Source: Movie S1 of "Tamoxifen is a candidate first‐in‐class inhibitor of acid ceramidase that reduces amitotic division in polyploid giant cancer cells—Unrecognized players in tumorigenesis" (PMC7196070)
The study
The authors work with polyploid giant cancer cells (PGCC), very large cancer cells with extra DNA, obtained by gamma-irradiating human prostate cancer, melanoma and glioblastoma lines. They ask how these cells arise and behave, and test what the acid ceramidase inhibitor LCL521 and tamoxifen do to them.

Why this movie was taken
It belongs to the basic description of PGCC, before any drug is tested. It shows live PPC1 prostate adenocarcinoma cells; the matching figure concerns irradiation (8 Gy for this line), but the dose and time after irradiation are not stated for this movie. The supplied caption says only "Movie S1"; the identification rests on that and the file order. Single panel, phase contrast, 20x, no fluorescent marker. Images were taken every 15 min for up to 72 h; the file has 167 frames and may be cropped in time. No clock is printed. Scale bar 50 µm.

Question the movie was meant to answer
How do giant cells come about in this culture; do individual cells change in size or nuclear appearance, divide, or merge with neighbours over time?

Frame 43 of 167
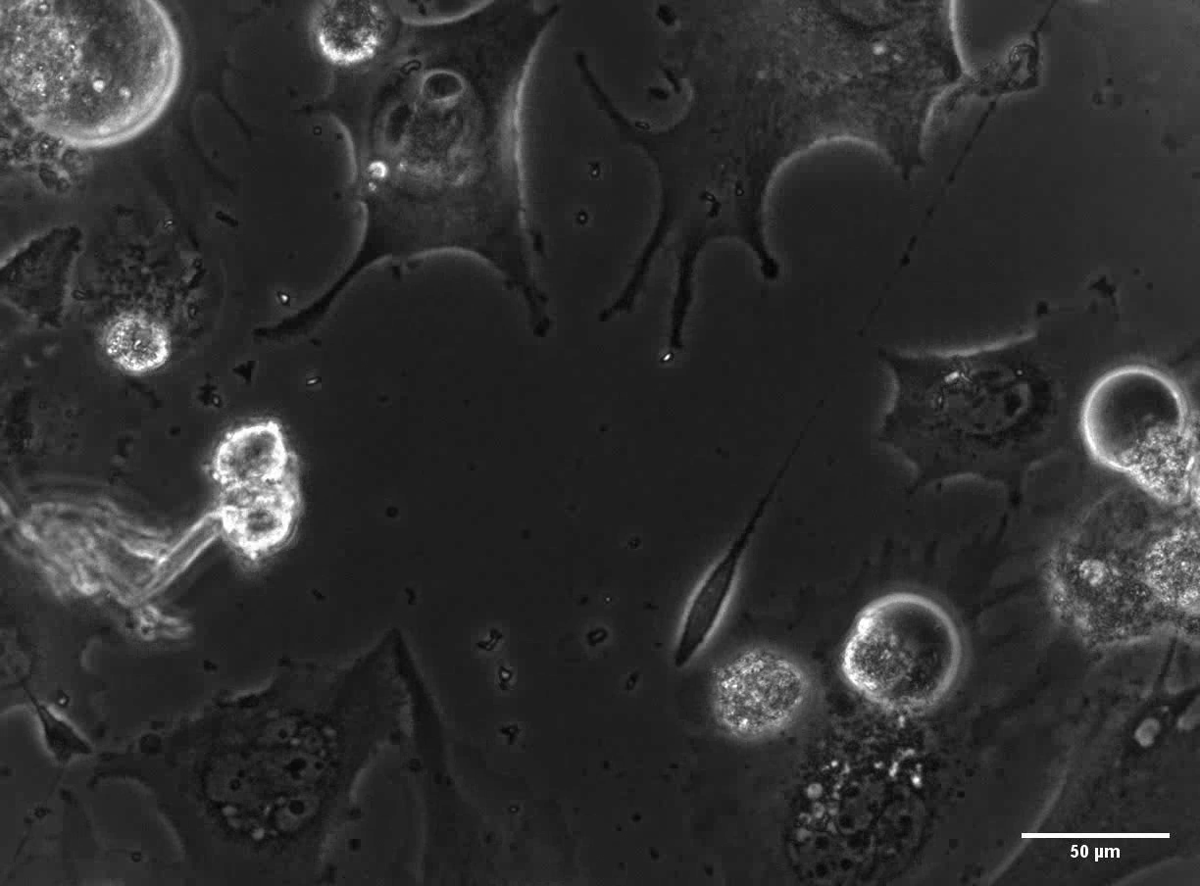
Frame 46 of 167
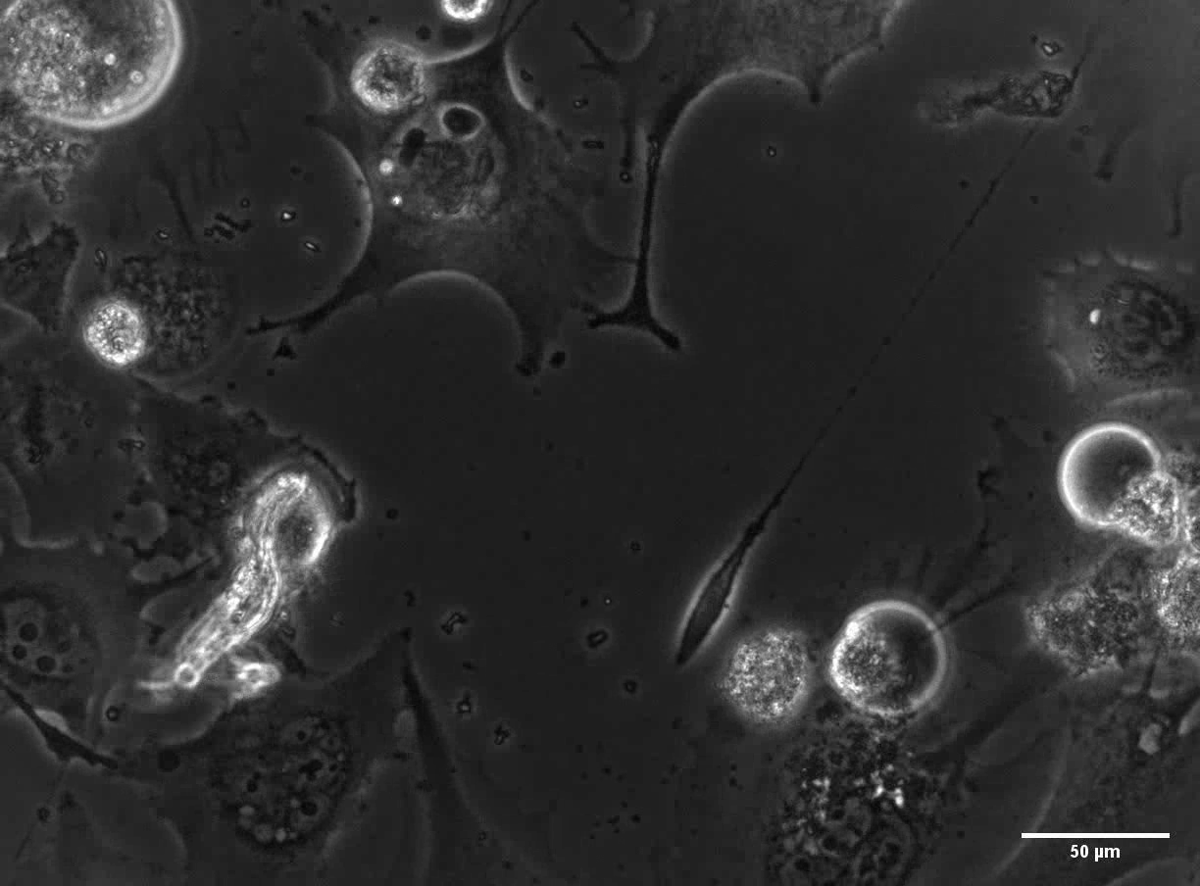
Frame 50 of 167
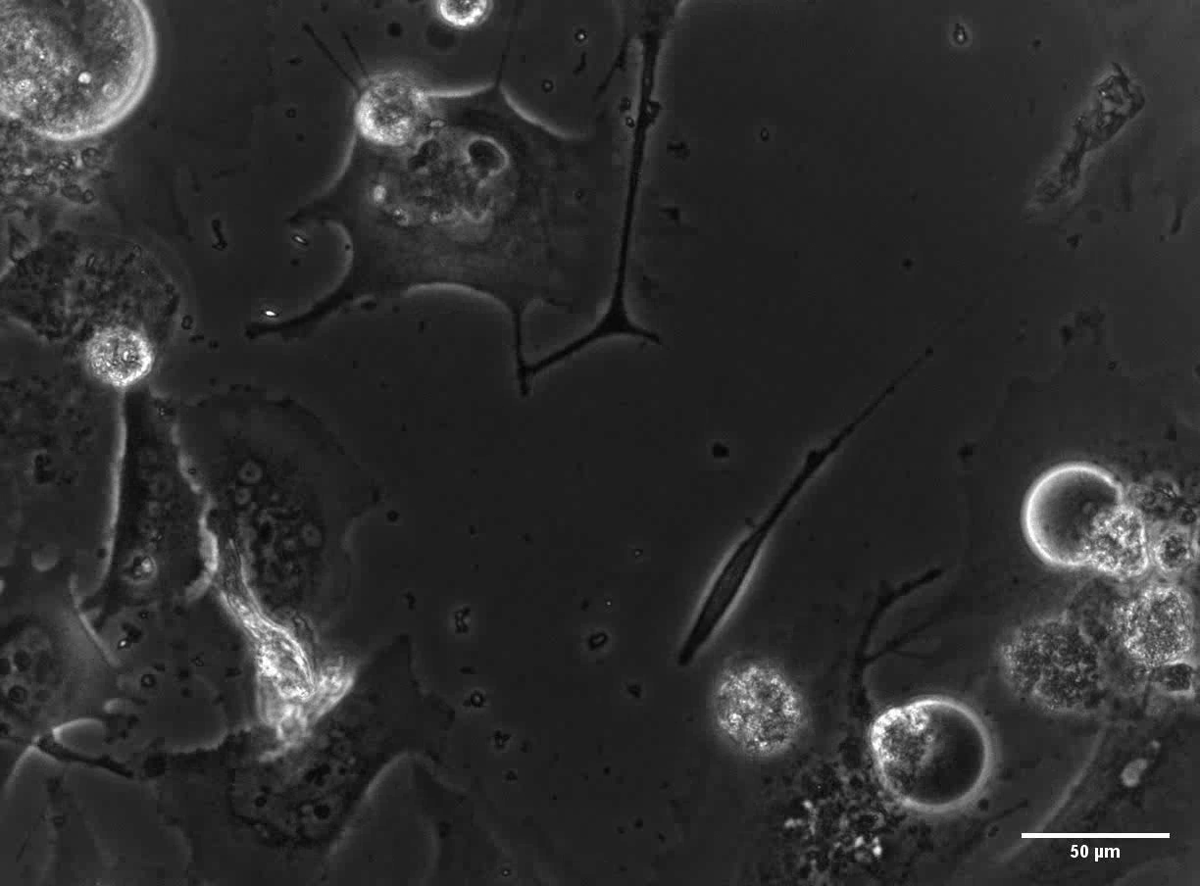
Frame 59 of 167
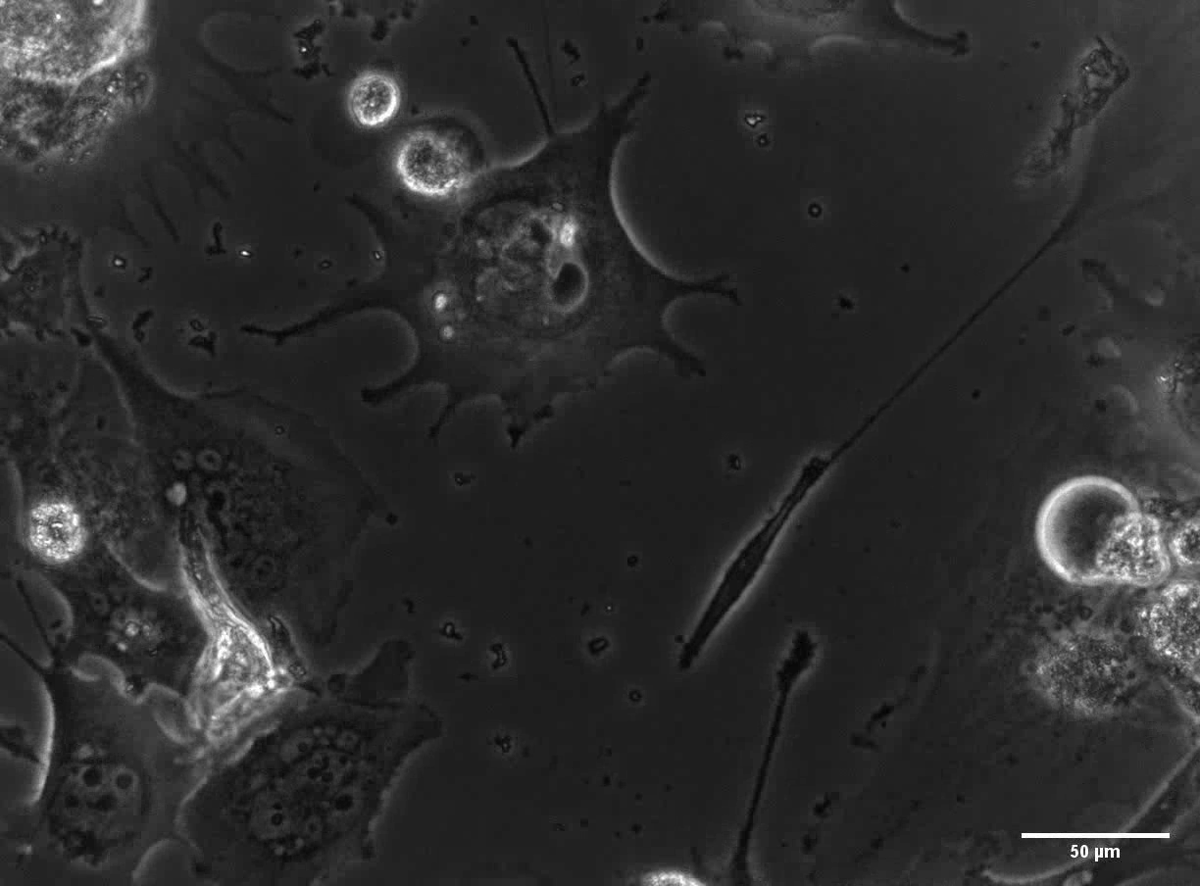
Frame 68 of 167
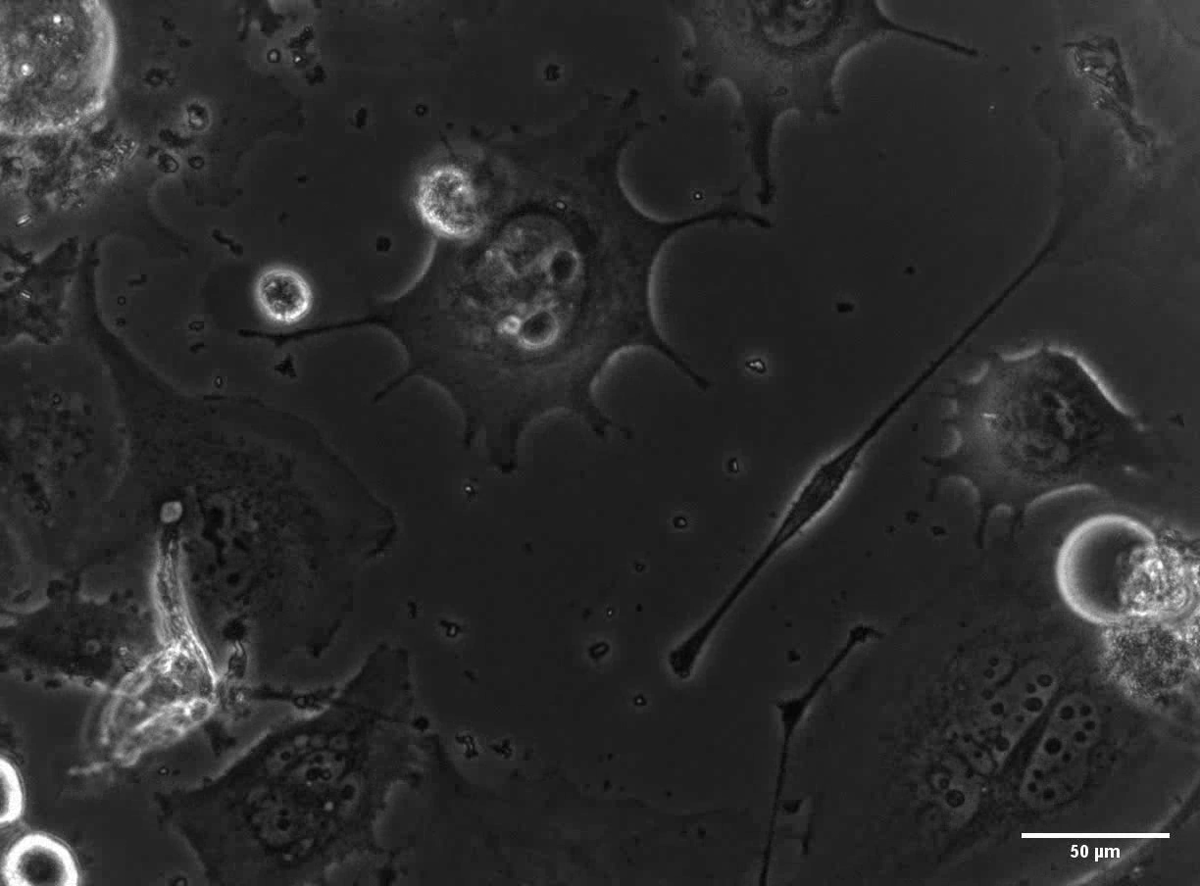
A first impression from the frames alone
Ring-like nuclear bodies appear after division and resolve into one nuclear region within about 6 h. Seen: both daughters show several ring-like bodies in their nuclear regions soon after respreading. In the broader daughter they fall to about three, then none, while dark lobed nucleolar material becomes clear. Inference: one reading is separate small nuclei or nuclear lobes that rejoin, so a cell could look multinucleate after a faulty mitosis and later hold one large nucleus. Vacuoles that clear, or several young nucleoli that coalesce (known in normal G1), would look similar.

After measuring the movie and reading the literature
Pale rings after division: probably passing vacuoles
In the one dividing cancer cell followed, pale rings beside the daughter's nucleus vanish one by one, and similar bodies were already there before division, so passing vacuoles are likelier than small nuclei rejoining, though one ring may have merged.

What cannot be tested comes first. This phase-contrast movie has no DNA, envelope or fluid marker, so the nature of the rings is inferred. Everything below is one division, one mother and three tracked rings in one daughter.

A PPC1 cell beside fibrous debris rounds, splits and respreads between frames 39 and 48. Both daughters show pale rings with darker centres. In the broader daughter three rings were tracked, and each is lost between consecutive frames: 56-57, 60-61 and 63-64. Steady nucleolar darkness and neighbour texture argue against focus loss. The first reader's basic sighting is therefore right.

"Appear after division" needs correcting. By eye, the mother has five pale bodies round a visible nuclear outline at frames 31 and 34; the ring among them tracks from 19 to 35, and one body is still seen at 37 as the outline is lost. No body was followed through mitosis, so inheritance is untested.

"Resolve into one nuclear region" is neither shown nor excluded. Two of the three rings were last seen about 17 µm from the nucleolus centre, but the nuclear edge is not resolved at that time. The third moved to within 10-12 µm, almost touching the pale cap over the nucleolus. When it vanished, the cap brightened and widened. This speaks for a merger in one of three. The cap is as bright at other times, frames 53 and 80, and no bridging frame exists.

Transient vacuoles remain the best reading, about 65%, because the bodies precede division and disappear abruptly, two of three with no visible approach. Dark centres may be an optical effect, but support is weak: the size trend holds within only one of three rings. Micronuclei collapsing in place (15%) or rejoining (12%) remain open, since the neighbour's true nuclei also look pale with dark dots. Published H2B tracking found that most micronuclei persist, while nuclear fusion has been reported in giant-cell organoids.

The paper's Fig 1C uses this movie for another cell; no opened figure or passage describes these rings. The two other movies gave no comparable division in sampled frames. The nearest paper opened reviews phase-lucent vacuoles in cancer cells, leaving little new here beyond one unproved example. The modest lesson is that, in this cell, pale rings near the nucleus cannot safely be counted as nuclei without a DNA stain.

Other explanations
1. Small nuclei or micronuclei that rejoin the main nucleus: about 12%. For: in 1 of 3 rings the adjacent pale cap brightens and widens at the moment of loss; dark-dotted look like nuclei. Against: no bridging frame seen; 2 of 3 lost with no visible approach to the nucleolus, although the nuclear edge is unresolved then; PMC7502055 reports most micronuclei persist.
2. Micronuclei that collapse or rupture in place: about 15%. For: abrupt loss; pre-mitotic bodies could be micronuclei; irradiated PGCC carry many (PMC8334289). Against: no dense remnant at the top ring's site (minimum 16 at 63, 21 at 64), and one body persists at 37 while the main nuclear outline goes.
3. Young nucleoli coalescing inside one G1 nucleus: about 4%. A dark nucleolus coexists with pale rings from about frame 50; this movie's nucleoli look dark.
4. Focus or display: about 2%; controls steady.
Remainder, about 2%: other bodies.

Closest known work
Nearest: PMC4329815 (opened), review of phase-lucent macropinosome vacuoles in cancer cells, with normal recycling or lysosomal merging. Same: pale round cytoplasmic bodies. Differs: mostly Ras- or drug-driven extreme vacuolation. Left as new: only one example around a division in a PPC1 giant-cell culture, with identity unproved.
PMC5342458 (opened, 30): vacuolation can be spontaneous or transient.
PMC7502055 (opened, 22): micronuclei in HeLa H2B-GFP mostly persist; a minority reincorporated, during mitosis.
PMC9957731 (opened, 21): nuclear fusion and micronuclei in PGCC organoids with H2B; nearest for the nuclear reading.
PMC8334289 (opened, 31): irradiated PGCC with scattered micronuclei.

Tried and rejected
Automatic ring counts: false hits on fibre and nucleolar rim; not used. Blob counts and tracks in the mother: partly captured by debris; only the ring track 19-35 is used. Back-tracking the top ring stops at 47. The claim that the right ring fills in as it shrinks was dropped: within-ring correlation is 0.18. The claim that the nuclear region is unchanged at 64 was dropped after checks. Distance to the nucleolus does not measure distance to the nuclear edge. Searches for PGCC vacuoles and interphase nuclear fusion gave no closer match.

